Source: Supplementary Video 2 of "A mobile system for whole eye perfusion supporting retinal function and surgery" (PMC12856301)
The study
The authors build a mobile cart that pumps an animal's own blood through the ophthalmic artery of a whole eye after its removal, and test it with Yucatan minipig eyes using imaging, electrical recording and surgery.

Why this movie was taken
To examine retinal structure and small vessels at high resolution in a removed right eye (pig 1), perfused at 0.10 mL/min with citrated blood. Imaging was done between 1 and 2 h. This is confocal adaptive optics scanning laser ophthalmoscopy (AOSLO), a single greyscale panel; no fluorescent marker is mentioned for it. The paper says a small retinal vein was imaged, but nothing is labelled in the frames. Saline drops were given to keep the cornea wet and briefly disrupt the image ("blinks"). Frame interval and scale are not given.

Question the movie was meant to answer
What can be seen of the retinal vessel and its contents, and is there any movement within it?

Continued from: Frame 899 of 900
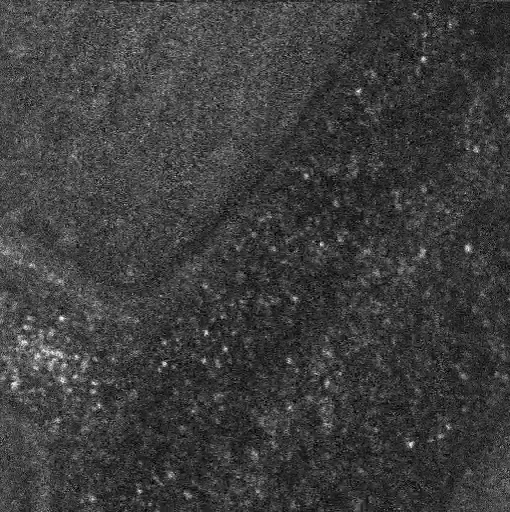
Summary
A pump replaces the heart in this removed pig eye, driving citrated blood through the ophthalmic artery; blood normally crosses the retinal capillaries and drains into veins. The movie shows blood flowing continuously through a small vein joined by a tributary. Bright points in both lumens, most likely blood cells or small aggregates, move together toward the junction while wall and tissue stay still (frames 131 to 143, 403 to 439, 779 to 787). Mid-vein cells cover about 6% of the vein's width every ten frames, tributary cells nearly as much, and cells beside the near wall or at the junction corner about half or less. Direction and speed are the same at the end as at the start, and neither vessel changes calibre.

Six interruptions (near frames 3, 154, 306, 456, 608 and 759) hid tissue and blood together and moved the view, as saline drops would. Cells vanished within a few frames and came back throughout the lumen in about 15 to 30. At the measured speed the vessel could neither empty nor refill that fast, so focus was lost and regained on a vessel that stayed full.

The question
The movie answers it: there is movement, and it is directed flow. About a quarter of the vein's points reappear just downstream in the next view sampled, two frames later, and about 1% appear upstream. Two streams converge, which supports a draining vein rather than a branching artery. Flow was still present as light failed (1 to 3, 757 to 759) and resumed unchanged.

The vessel has a layered margin (461, 720). The identity of the points is unproven without a label, though confocal adaptive optics imaging can show dim reflections from blood cells (PMC10670340). Without a frame interval or scale, speed cannot be given in real units, and one confluence cannot stand for perfusion of the whole retina.

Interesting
First, the flow looks slow. Cells need about 170 frames to travel one vein width and can be followed for up to 36 frames. In living human eyes, 30 frames per second was too slow to track individual cells in retinal vessels of 15 to 105 µm (PMC6723736). If this movie was recorded and saved near that rate, venous flow is probably well below normal, perhaps because of the low pump rate or because blood takes other routes. Confidence is high in the frame-based speed, low on the cause. The frame rate, the scale and a range of pump rates would test it.

Second, the tributary's dense patch and the bright lane along mid-vein keep the same fine pattern throughout, fixed to the retina, while cells cross them at normal speed. They brighten and dim in opposition (around 400, 680 and 829). They are probably reflections from vessel wall or nearby tissue at different depths, not crowds, clots or cell-rich streams. Confidence is high that they contain fixed structure, moderate on the source. A focus stack would show their depth.

Third, cells slow below the junction corner to about 40% of mid-vein speed (137 to 147, 639 to 647). Low flow is expected at the apex of a confluence, and leukocytes or aggregates might collect there during longer perfusion. None is seen to stick here. Leukocyte and platelet labels over hours would test this.

